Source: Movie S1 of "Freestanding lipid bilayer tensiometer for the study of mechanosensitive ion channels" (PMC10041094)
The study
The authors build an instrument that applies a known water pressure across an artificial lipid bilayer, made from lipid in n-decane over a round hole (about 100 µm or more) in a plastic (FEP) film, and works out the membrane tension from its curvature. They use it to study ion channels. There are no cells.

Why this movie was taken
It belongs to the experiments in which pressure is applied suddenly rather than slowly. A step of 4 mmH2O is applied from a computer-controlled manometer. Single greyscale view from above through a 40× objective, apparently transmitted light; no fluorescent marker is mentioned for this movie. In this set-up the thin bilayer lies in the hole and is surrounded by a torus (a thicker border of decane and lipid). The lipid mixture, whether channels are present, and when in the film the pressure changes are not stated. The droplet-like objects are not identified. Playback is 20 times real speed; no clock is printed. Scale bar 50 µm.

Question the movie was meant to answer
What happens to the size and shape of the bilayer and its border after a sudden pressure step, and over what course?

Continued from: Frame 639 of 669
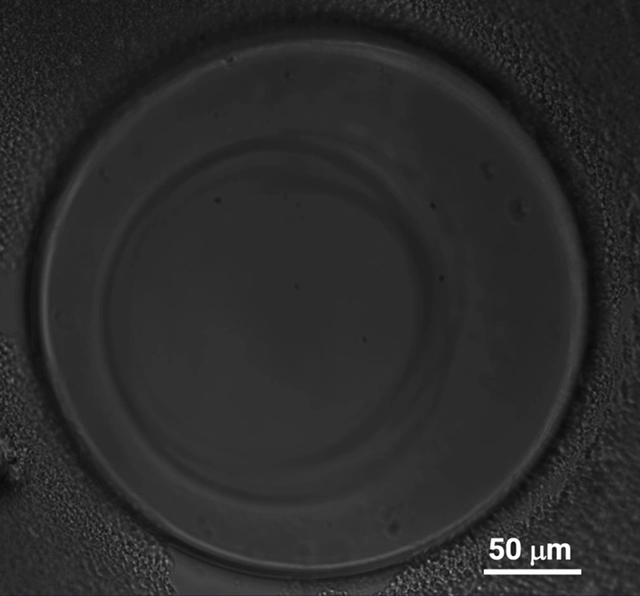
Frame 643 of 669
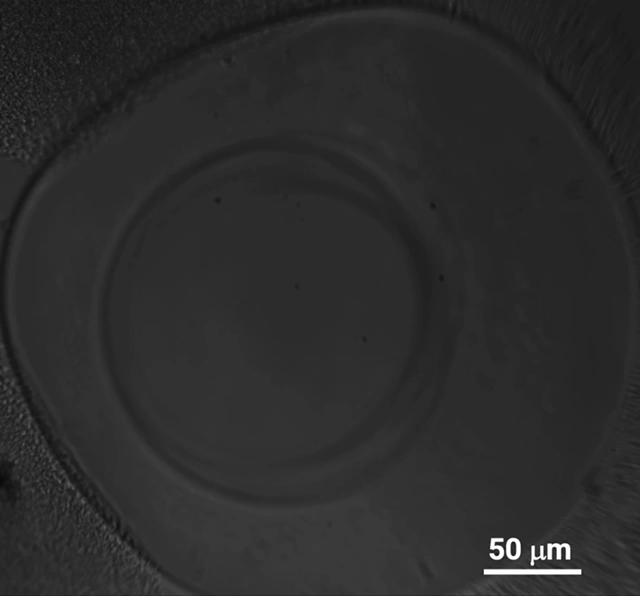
The film has broken out of its slow inflation and is expanding runaway-fast, probably because something that limited its growth has given way. Its outline widens from about 281 to 323 µm in four frames, against only 5 µm over the previous 34, with most of the gain in the last three. The arcs from the hole stay put, while spots near the right-hand margin ride outward by about 28 µm, roughly as far as that margin.

The outline also loses its circle. It runs nearly flat along two droplet patches and bulges into the clear lane between them, so the droplets probably obstruct its spread. A free overhang should stay round; my overhang reading and spherical tension estimates therefore no longer hold here. On the crowded side, droplets smear into radial streaks, suggesting rapid outward displacement.

The attachment may have slipped across the plastic, or pressure may have risen; rupture with retracting border material is also possible. The margin still looks continuous, but that alone does not prove the bilayer is intact.

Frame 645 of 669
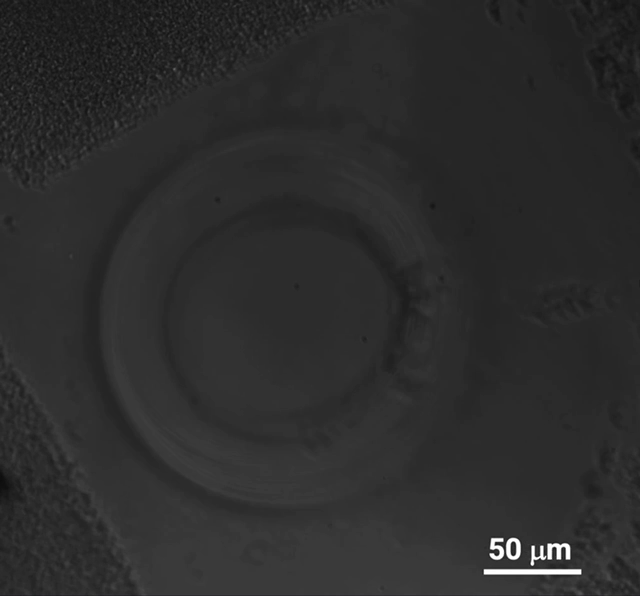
The bulging film has failed, most likely by rupture: its outline, about 323 µm wide at frame 643, is gone within two frames. A fluid bilayer under tension typically fails when a pore opens and grows, but no pore or retracting edge is caught here. Deflation looks too abrupt to explain this, though pinching off at the hole is possible. So expansion ended in collapse, not a new balance.

At the hole, a border about 35 µm wide now surrounds a clear centre about 117-120 µm across, with ragged material along its crowded side. This is probably leftover lipid and decane recoiled onto the rim. The centre could be open water or a re-formed bilayer; this view cannot tell.

The plastic remains cleared where the film had spread, with broken droplet clumps far out on the crowded side and a stray clump within. The edge of the upper opposite sheet now lies roughly 10 µm farther in, while droplets deeper in that sheet hardly move. Its rim probably relaxed after being pushed by the film, although the bulge may also have hidden part of it.

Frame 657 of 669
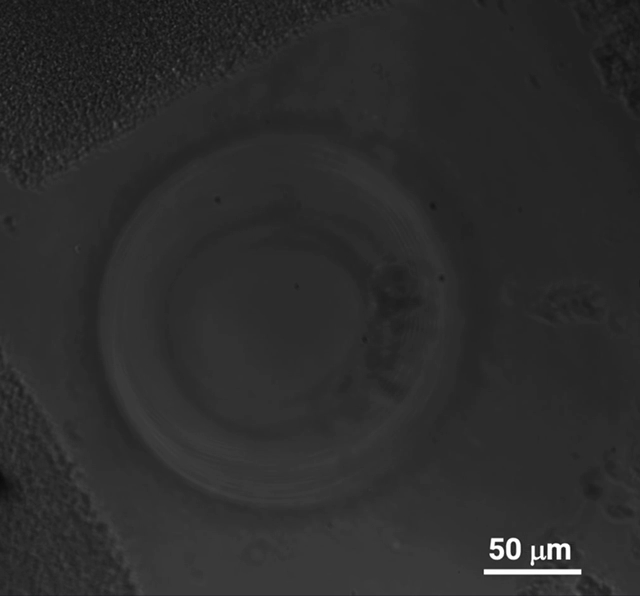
The material left at the hole is relaxing inward after the collapse, mainly along the crowded side. Its ragged inner edge advances roughly 15 µm, fast at first and then slowing, and the upper edge follows less far, while the opposite edge barely moves and softens. The clear centre therefore narrows from about 117 to roughly 100 µm, near its starting width. As the clumps leave the rim, the fine concentric lines of the plastic reappear, so the rim itself has not moved.

Lipid and decane thrown outward by the expansion probably flow back and form a new, uneven torus. This makes a re-formed film somewhat more plausible than before, because remnants around an open hole would tend to stay gathered at the wall. Water moving through an open hole could still carry them inward.

Outside, broken droplet clumps drift a few micrometres farther away, suggesting residual flow, while the large sheets stay put. No renewed bulge appears.

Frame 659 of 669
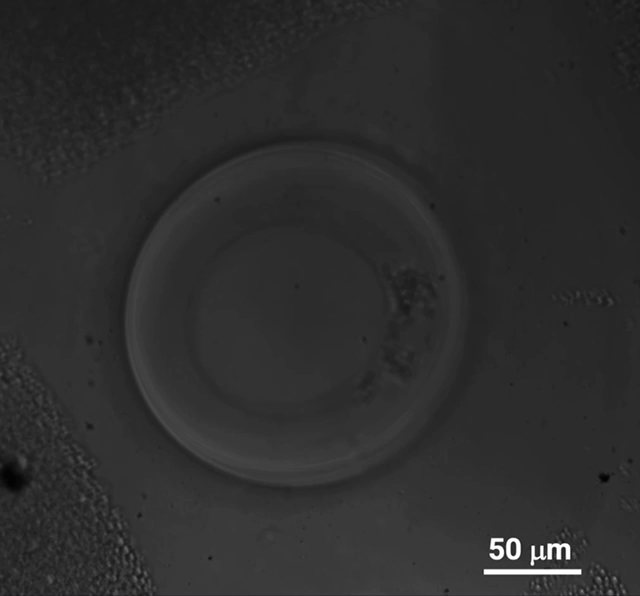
The material at the hole shows no measurable further relaxation: the whole film and hole have shifted abruptly relative to focus, probably through refocusing or flexing. The rim, ring and distant droplet clumps move sideways together by several micrometres. The rim's apparent narrowing to about 175 µm probably reflects the focus moving from the hole's flared mouth, where the fine concentric lines lie, toward its narrower waist. The central specks do not move with the hole, so they probably lie in the optics and say nothing about the film.

The sharper view makes a re-formed bilayer more plausible. A smooth, almost circular edge encloses a clear centre about 100 µm wide, inside a 35-40 µm border, close to the starting layout. The remaining clumps lie between that edge and the rim, as expected if lipid and decane have rebuilt a thicker torus. However, the edge could instead be the narrower far opening of a tapered hole, leaving open water at the centre; only an electrical measurement or renewed bulging would settle this.

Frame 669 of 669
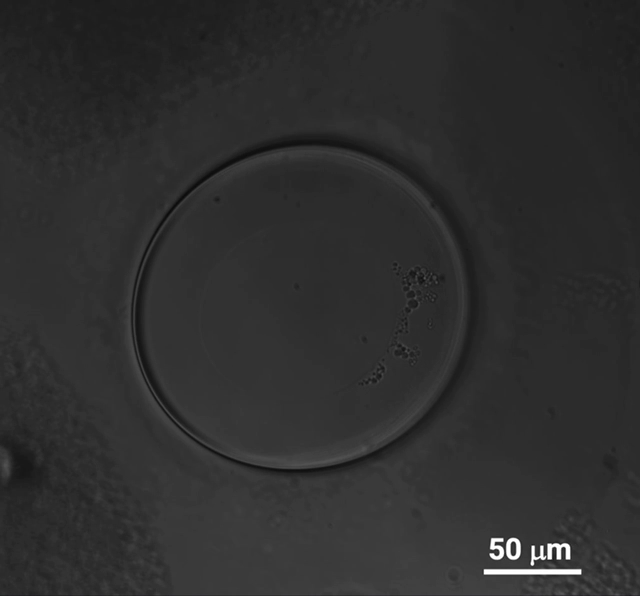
The material at the hole has settled, and a re-formed bilayer, lying roughly flat, is now the better explanation. Refocusing to the hole's depth resolves the ragged clumps as separate, unmerged droplets. They line the crowded side of a faint ring still about 100 µm across and do not enter its clear centre. As before the step, they are probably excluded by the thin bilayer and held in the thicker torus of lipid and decane.

The ring thins and nearly vanishes while the rim, about 170 µm wide, turns crisp. A plastic edge should stay stronger, so the tapered-hole reading I offered last time looks less likely, though not ruled out. A film surviving at the hole also lends weight to the bulge having pinched off rather than simply burst.

No new bulge grows, so the pressure has probably been released or equalised; an open hole would also stay still. Only an electrical measurement could confirm a sealed bilayer.

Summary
The bilayer spans a hole about 170 µm wide, and its torus of lipid and decane can supply new area without much molecular stretching. Tension therefore depends largely on the bilayer's balance with the border monolayers.

The film began intact, about 95 µm wide. From about frame 11 its border droplets blurred and slid while the rim and plastic kept their focus, so the film probably bowed. By frames 41-49 it had apparently widened to about 113 µm, probably as monolayers zipped together at the border. By frame 203 an outline 198 µm wide had passed the hole and displaced the droplet-laden border. It then grew slowly to 281 µm by frame 639. Estimated volume gain per frame was nearly constant until about frame 430, then rose by about a third.

Between frames 639 and 643 the film expanded abruptly to 323 µm and lost its circular shape; by frame 645 its outline had vanished. Remaining material relaxed inward, and by frame 669 a smooth ring about 100 µm wide, probably a re-formed bilayer, lay inside the unchanged rim. Abrupt focus shifts fall around frames 39-49, 115-121 and 657-663. The frame rate is not given, so frame numbers are my only times.

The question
Partly. The film had no lasting new balance: it widened early (frames 11-49), bulged beyond the hole, inflated slowly (to 639), ran away (639-643) and collapsed (643-645). The border was pushed outward unevenly, then partly gathered back at the hole (645-669). A likely reason is that, beyond a hemisphere, a film at nearly constant tension balances less pressure as it widens; the slowly rising volume gain fits this. In the companion movie of short pressure pulses up to 5 mmH2O, a film about 195 µm wide in a larger hole widened by about 4-11% in successive later pulses and shrank back each time. Area exchange with the border can thus be reversible when the load is brief.

A ring that may be the bilayer's edge could be followed on the less crowded side until about frame 300, where it met the outline, so I cannot say how much of the later bulge was thin bilayer. Height, tension and the moment of the pressure step are not shown. My tension values assumed a sphere carrying the full 39 Pa and are not measurements.

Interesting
Width grew smoothly for hundreds of frames. I suggested that flow through the hole set the pace, but a rough viscous-flow estimate makes an open hole this wide far too conductive. Slow delivery from the manometer or border drag seems likelier (moderate confidence). Recording chamber pressure and side-view shape while changing tubing resistance would separate them.

A bilayer probably re-formed after the collapse: remaining droplets lie along the smooth ring and stay out of its clear centre. This could mean that the torus reseals the hole, or that the bulge pinched off (moderate for a bilayer, low for pinch-off). High-speed imaging with capacitance and conductance recording would test both.

Droplet sheets on the plastic swept toward the bulge in separate episodes (about frames 321-347, 381-431 and 477-519) while the film grew smoothly. Related experiments dry lipid in decane onto both faces of the film (PMC11192074), so the sheets may be such residue. Their flow might feed the film, but it does not set the pace, and a return flow of water could also carry droplets (low confidence). Fluorescent lipid and separate water-borne beads would distinguish these.

